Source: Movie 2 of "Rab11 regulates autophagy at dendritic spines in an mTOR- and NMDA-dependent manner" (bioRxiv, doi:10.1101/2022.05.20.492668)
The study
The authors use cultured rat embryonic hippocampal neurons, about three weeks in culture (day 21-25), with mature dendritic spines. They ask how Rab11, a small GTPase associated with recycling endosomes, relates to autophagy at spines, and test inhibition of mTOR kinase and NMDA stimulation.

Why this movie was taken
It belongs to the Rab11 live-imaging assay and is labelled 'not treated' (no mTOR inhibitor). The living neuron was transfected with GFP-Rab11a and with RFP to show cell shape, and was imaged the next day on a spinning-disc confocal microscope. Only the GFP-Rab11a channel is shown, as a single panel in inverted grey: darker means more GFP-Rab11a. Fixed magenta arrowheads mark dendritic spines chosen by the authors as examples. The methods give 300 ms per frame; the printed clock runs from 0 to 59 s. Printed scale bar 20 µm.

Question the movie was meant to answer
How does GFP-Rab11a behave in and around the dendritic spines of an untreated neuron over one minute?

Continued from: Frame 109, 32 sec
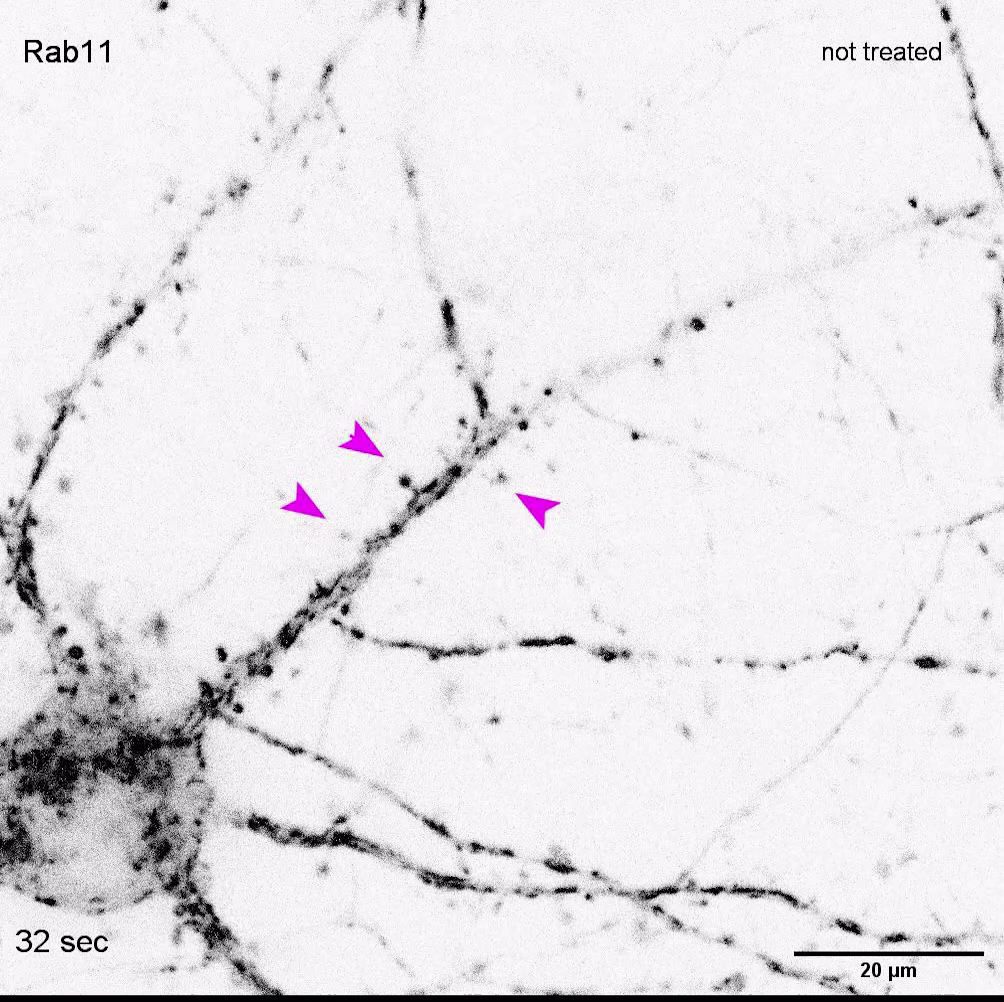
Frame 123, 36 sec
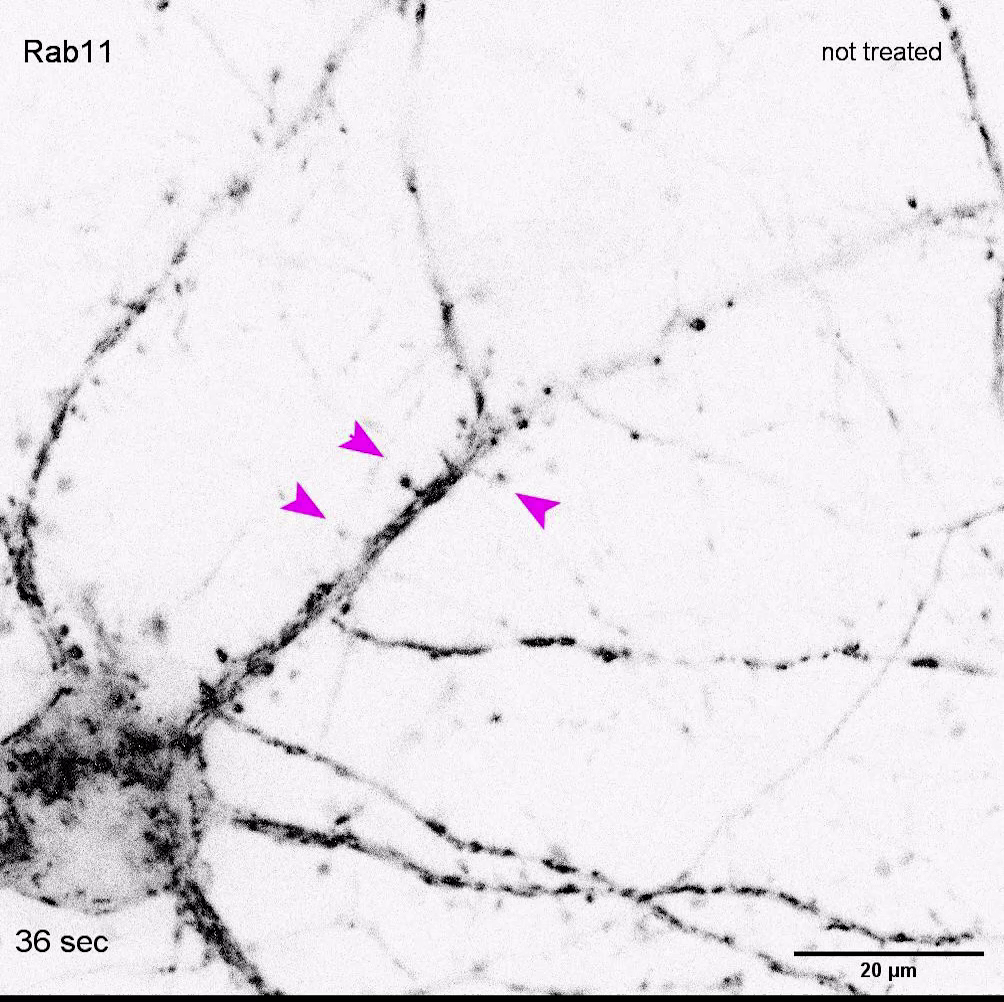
Rab11 membrane lengthens along the soma margin, between the recycling network and the base of the left dendrite. A dark curved tubule already lies at the upper end of this margin at about 33 s; it straightens and extends to some 5-6 µm by 36 s, and further label along the edge below brings the broken file to roughly 9 µm. The RFP fill of the soma edge (companion movie) stays even, so this is movement of membrane, probably motor-driven along microtubules beneath the plasma membrane. No fusion is visible.

In the main dendrite, separate patches merge into long parallel strands, and the shaft beside the strong spine becomes denser as the streak above the branch point shrinks. Membrane may have passed from branch to shaft, though I cannot follow it across.

Shaft loading still does not dictate spine loading: the strong spine keeps its head spot, the spine across the dendrite its small remnant, and the marked spine nearest the soma stays nearly empty. The side spine on the lower dendrite holds a darker, longer spot.

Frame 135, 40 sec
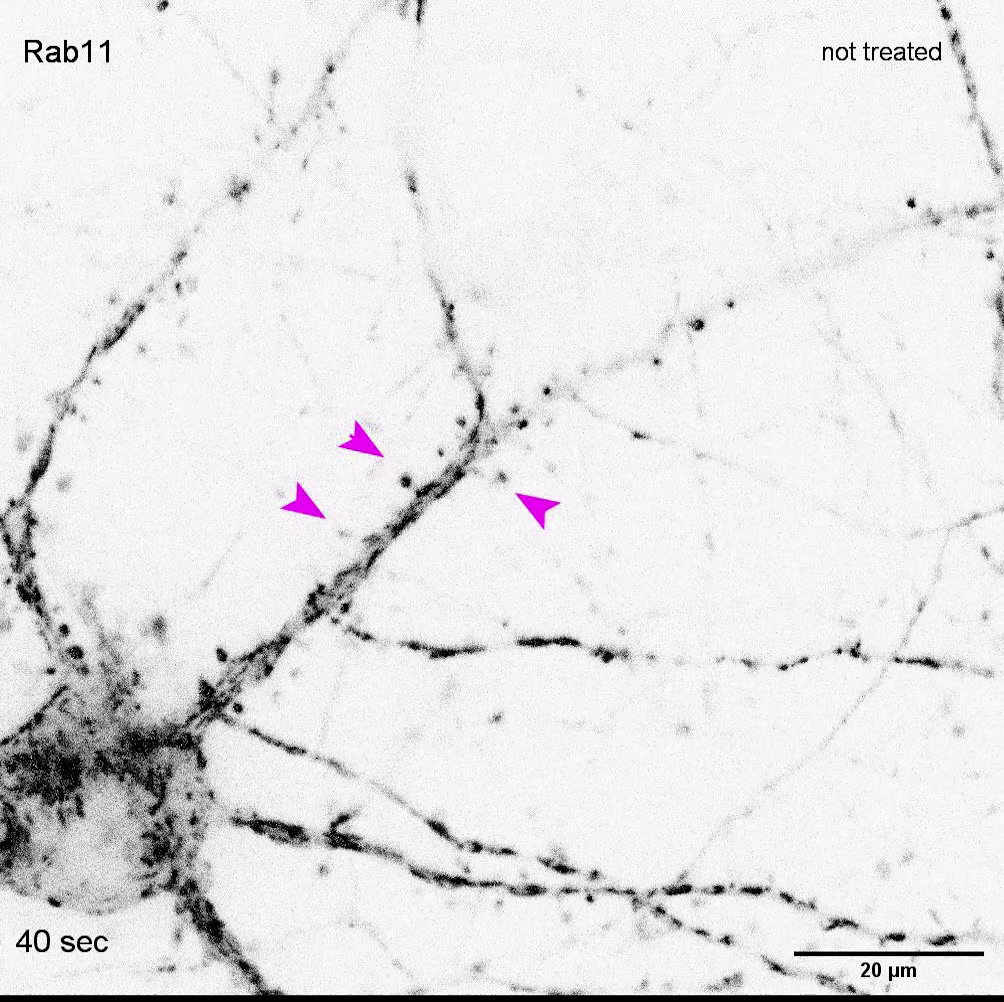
Rab11 membrane in the side spine of the lower dendrite becomes continuous with the shaft. The head spot, still separate or thinly linked at about 37-38 s, is joined by a thick curved streak through the neck from 39 s, and this persists at 40 s. A tubule or elongated endosome now probably spans the neck, either reaching down from the head or arriving from the shaft; the direction is unclear.

The label along the soma margin closes its gap and runs nearly continuously for about 10 µm at 38-39 s, still dark but beaded at 40 s, so it is a tubule or a file of vesicles lasting several seconds. In the main dendrite, the dense stretch beside the strong spine opens into thinner strands, while label again curves from the upper branch into the shaft, as expected for repeated carrier exchange.

Through this, the strong spine keeps its head spot, with a variable neck link, and the spine across the dendrite keeps its small remnant. Between that remnant and the shaft a separate, faint streak begins to appear. The marked spine nearest the soma shows only a faint trace, with no convincing re-entry.

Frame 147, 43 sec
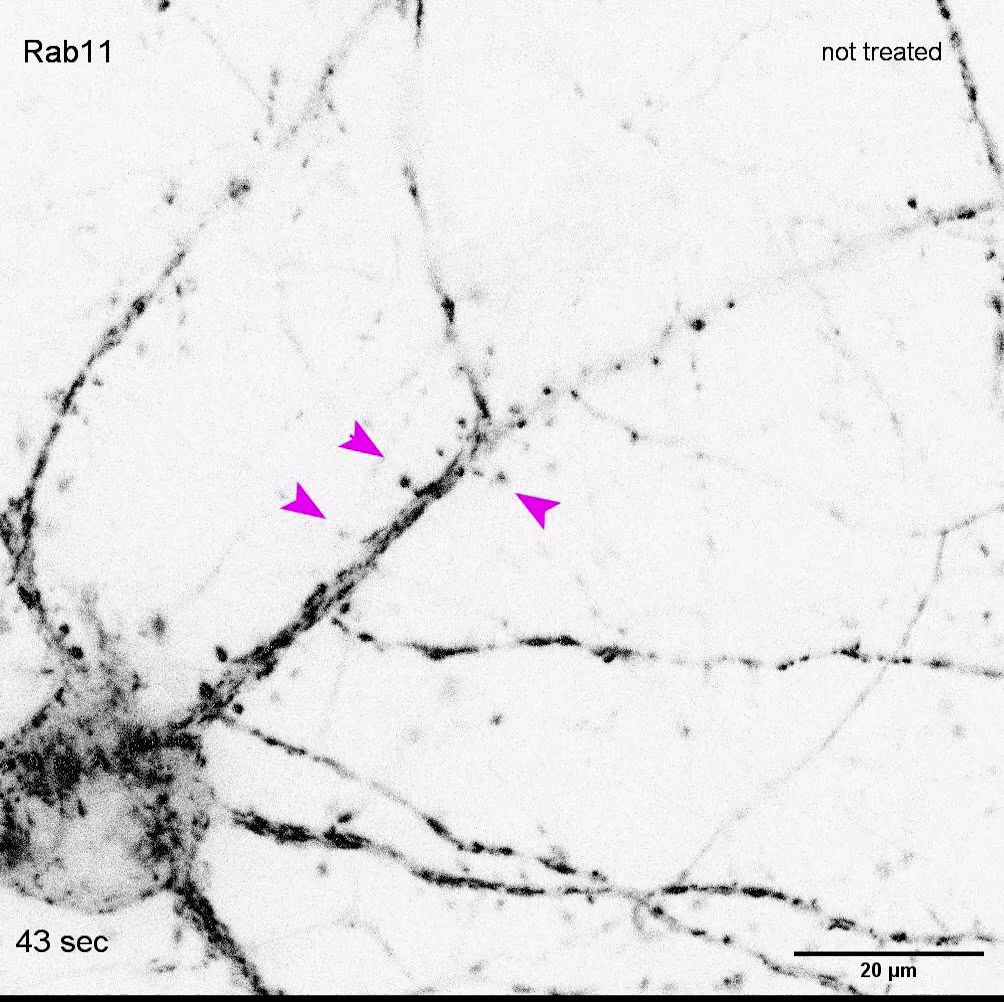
Rab11 membrane in the side spine of the lower dendrite separates again. The thick streak still fills the neck at 42 s, then breaks by about 43 s into a spot that stays in the head and a knob left at the shaft edge. The head therefore keeps membrane while the neck clears, as if a tubule thinned or divided between them.

Beside the spine across the dendrite, a separate streak about 1 µm long now projects from the shaft, short of the spine's unchanged remnant. It was absent earlier and is probably an endosome moving into a thin neck or small neighbouring spine. The marked spine nearest the soma shows a milder version: a short process projects from the shaft toward its neck at about 41-43 s, but the head stays nearly empty. Membrane reaching the spine base is evidently not enough for capture.

The strong spine keeps its head spot, with neck label strongest at about 41 s. Meanwhile the main shaft packs into longer, denser strands, and the soma-margin streak breaks into puncta, so carriers outside these spines remain more mobile.

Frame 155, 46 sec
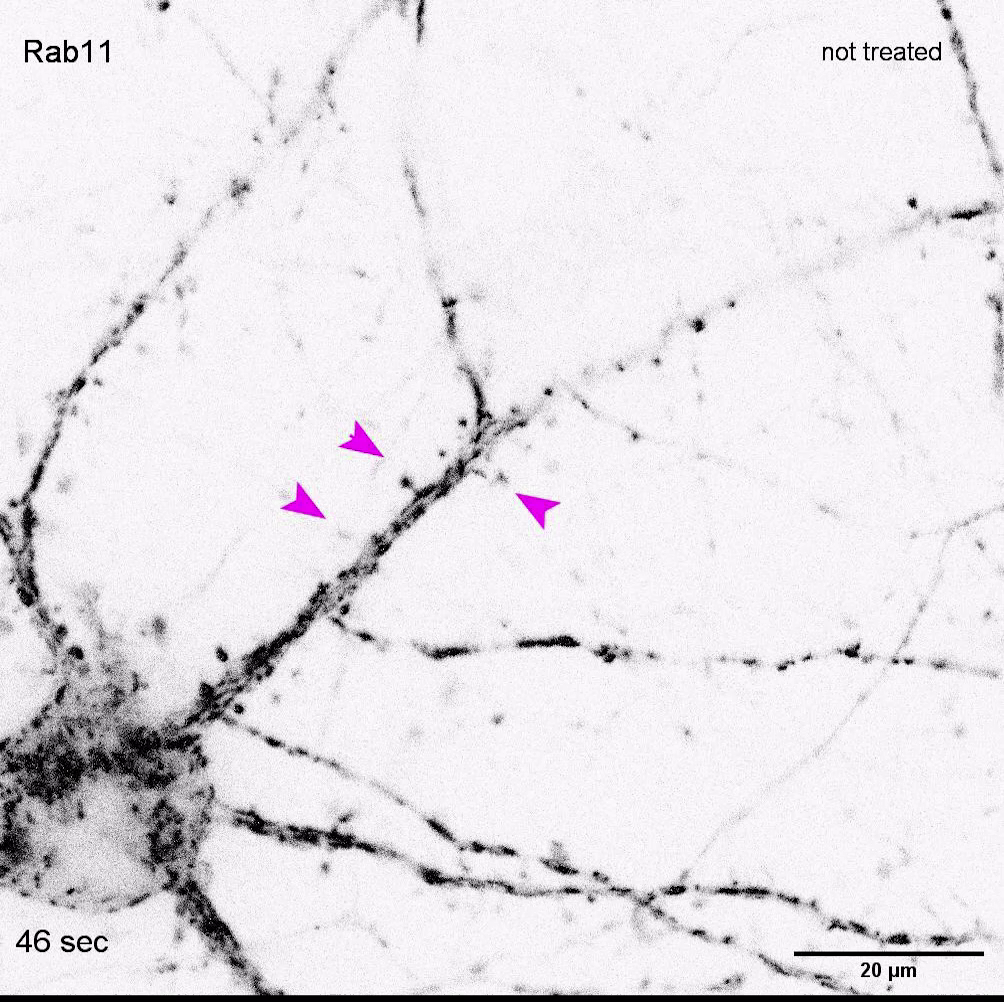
Rab11 membrane fades in the side spine of the lower dendrite. Its head spot is thinly rejoined to the shaft at about 45 s and then dims by 46 s, while a dark knob stays at the neck base. Membrane probably slips back through the neck, although this step is too quick to follow.

The separate streak beside the spine across the dendrite grows darker and is partly continuous with the shaft, about 2 µm out, while that spine's own remnant hardly changes. Rab11 is therefore arriving at one small site as a neighbouring head stays weakly loaded.

In the upper branch, the dense streak lengthens into a continuous curve that passes the branch point by about 45 s, while the long strands in the main shaft break into shorter patches. Motor-driven exchange at the junction probably continues, with no traceable direction.

The strong spine keeps its head spot, slightly smaller, with a faint link to the shaft, and the marked spine nearest the soma stays nearly empty. Baseline spines therefore still differ in retention while the shaft pool keeps rearranging.

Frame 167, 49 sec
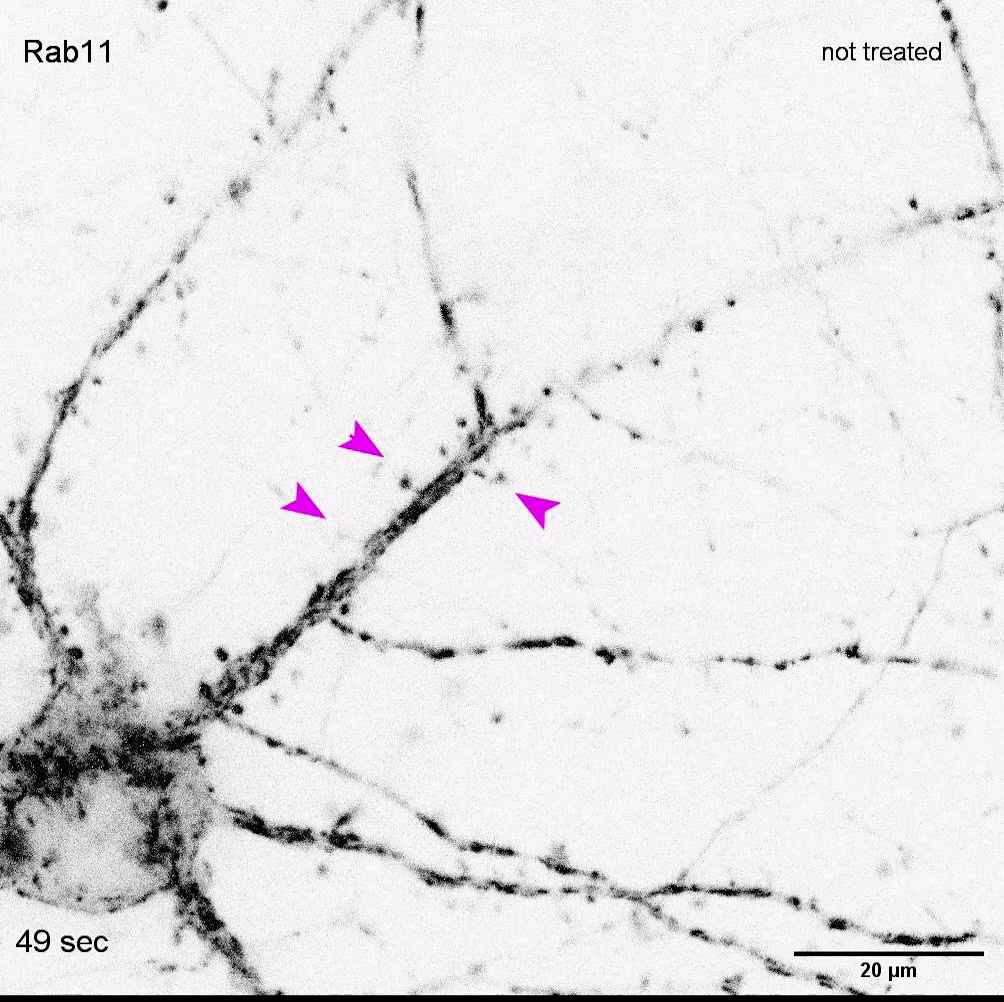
Rab11 membrane reloads the side spine of the lower dendrite. A thin link crosses the neck from about 47 s, thickens into a straight dark streak from shaft to head at 48-49 s, and by 49.8 s most of it is gathered in the head. Here membrane appears first near the shaft and then in the head, so entry is the simplest reading, probably of a tubule or elongated endosome.

Beside the spine across the dendrite, the separate streak shifts slightly outward and becomes a compact bar no longer clearly joined to the shaft; the spine's own remnant is unchanged. The marked spine nearest the soma stays nearly empty. The strong spine keeps its head spot as its neck label fades almost completely, despite a denser shaft alongside, the clearest sign yet that the head endosome is held independently of neck and shaft traffic.

In the main dendrite, dense shaft label near the soma loosens into separate strands, while beside the strong spine short patches join into a long, dense stretch by 49 s. In the upper branch the continuous curve breaks, leaving a streak at the branch point and a separate patch farther up.

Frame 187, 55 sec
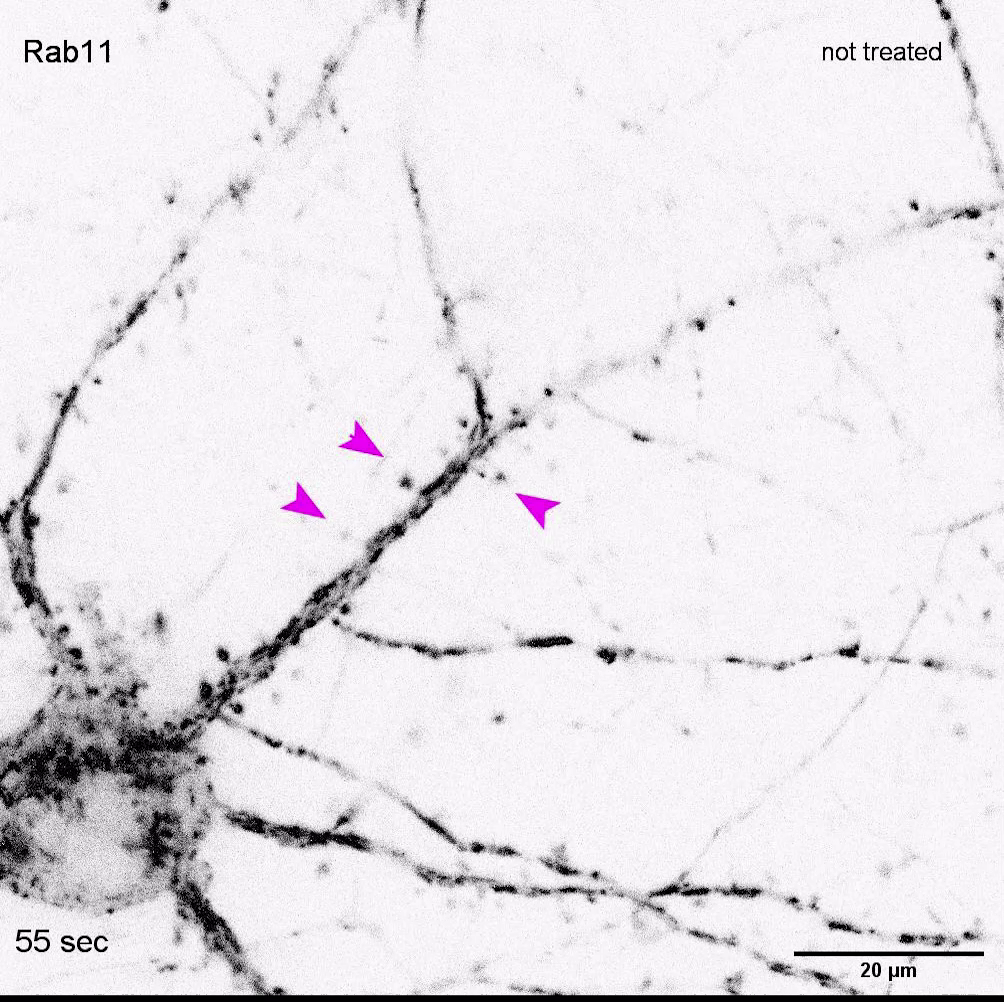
Rab11 membrane in the upper branch appears to collect at the branch point. The separate patch farther up weakens while the short streak lengthens into a dense, continuous curve by 55 s. Carriers may have moved toward the shaft and paused there, but I cannot follow the patch into the curve. In the main dendrite, the dense stretch beside the strong spine loosens into thinner strands by about 53 s and partly refills by 55 s, so these assemblies last only seconds.

In the lower dendrite, patches near the soma merge into a dense strand running past the side spine. That spine keeps a rounded head spot throughout, separate at about 51 s, linked to the shaft through its neck at 52-53 s and only weakly linked at 55 s. The newly loaded membrane has thus stayed in the head while the neck connection comes and goes.

The strong spine keeps its head spot, with a faint neck link at 52-54 s that is nearly gone by 55 s. The compact bar beside the spine across the dendrite holds its place, and that spine keeps its small remnant. The marked spine nearest the soma stays nearly empty, so retention still differs between spines.

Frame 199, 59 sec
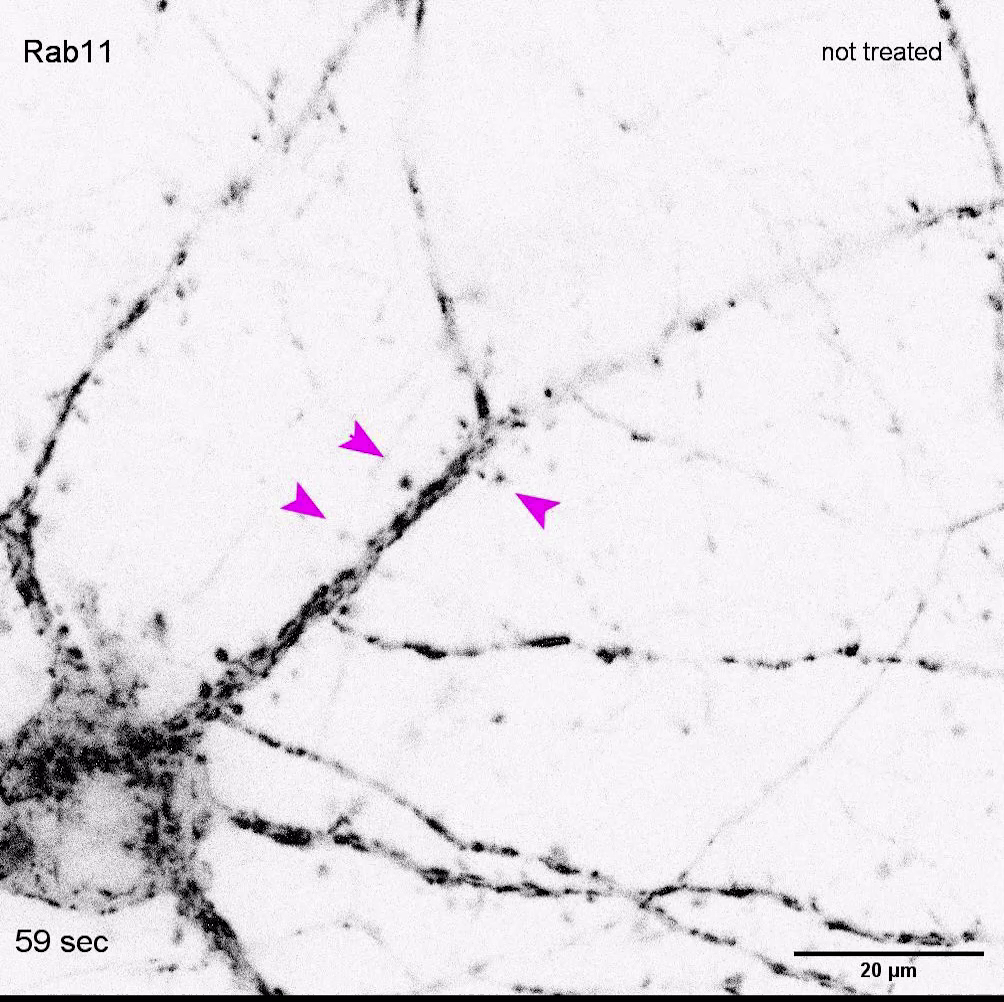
Rab11 membrane keeps turning over in the shafts to the end of the minute, while the spines keep their unequal loads. In the upper branch, the dense curve through the branch point shrinks to a short streak just above it, and the main shaft beside the strong spine gathers dense patches again. Some membrane may have passed into the shaft, but I cannot trace it.

In the lower dendrite, the strand near the soma breaks, leaving a dense patch and a paler gap before the side spine. The side spine's head spot persists to about 58 s and then thins into a fainter arc linked to the shaft, so its hold on this membrane, now about 10 s, may be loosening.

The strong spine keeps its compact head spot with little neck label. It is about a quarter dimmer than at the start, but its RFP fill (companion movie) dims as much, so this is not evidence of Rab11 loss. The spine across the dendrite keeps its remnant, with the compact bar still beside it, and the marked spine nearest the soma stays nearly empty. At baseline, some spines retain Rab11 endosomes for at least a minute, while others lose or regain them within seconds. Autophagy was not measured here.

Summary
This untreated neuron keeps much of its Rab11 membrane moving, while individual spines hold, release or briefly receive some of it. In other work, motors carry recycling endosomes along dendritic microtubules, and myosin V on actin brings them into spines (PMC5411814). Here, dense Rab11 stretches in the shafts formed and dispersed within seconds throughout. In the upper branch, label stayed dense above the branch point for about 16 s, weakened by 20 s, and label at the branch point then rose and curved into the main shaft at 22-27 s, as if membrane passed from branch to shaft, though no single carrier could be followed.

The strong spine kept a compact head spot from 0 to 59 s while its neck label came and went. The spine across the dendrite had an endosome that stretched into the neck by 2 s and disappeared between 8 and 9 s, leaving a small remnant; a separate bar of Rab11 moved out beside it from about 36 s and stayed. The marked spine nearest the soma received a streak at about 13 s and lost it by 17 s. A side spine on the lower dendrite emptied at 13-15 s, refilled at 20 s and later exchanged membrane repeatedly with the shaft. Along the soma margin, a tubule or file of vesicles reached about 10 µm at 38-39 s.

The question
Largely answered for these spines. Within one minute, GFP-Rab11a is both retained and mobile, and spines differ. One head retains it throughout, one loses part of its load within about a second, one receives a visit of 2-3 s, and an unmarked one empties and refills. Adjacent shaft density does not predict spine loading. The RFP fill of the same neuron (companion movie) shows that these spines persist and that RFP does not change in step with the rapid events, which argues against focus as their cause. A slow fall of about a quarter in the strong head is matched by RFP and is not Rab11 loss. A retained spot could still exchange Rab11 molecules or small vesicles. Successive distinct images are about 0.6 s apart, so some crossings of the neck fall between them, and the motors are not shown. A few spines in one neuron cannot give a typical rate, and autophagy and mTOR effects were not tested here.

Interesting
1. The side spine on the lower dendrite held Rab11 until about 13 s, was nearly empty from 15 to 20 s, refilled abruptly, and later showed a streak that spanned the neck and broke, leaving a spot in the head. One spine may thus exchange recycling membrane several times a minute. Confidence in emptying and refilling is high, in the direction of later exchanges low. Fast volumetric imaging, with and without myosin V inhibition, would test this.

2. The streak entering the marked spine nearest the soma advanced about 2 µm in roughly 2 s and returned faster, without being captured. A nearly 1 µm/s advance could be myosin V, or a motor on a microtubule that briefly entered the spine. Confidence in entry and return is high, in the motor low. Labelling growing microtubule ends alongside Rab11 would separate these.

3. In the thin side branch, a dense mid-branch patch stays in nearly the same place throughout. Rab11 there is enriched relative to the RFP fill, about 1.2-1.5 against 0.5-1 in most neighbouring stretches, so it is not just a wider part of the neurite and may be a local endosome store. Confidence is high for persistence, low for function. Photobleaching would test exchange.

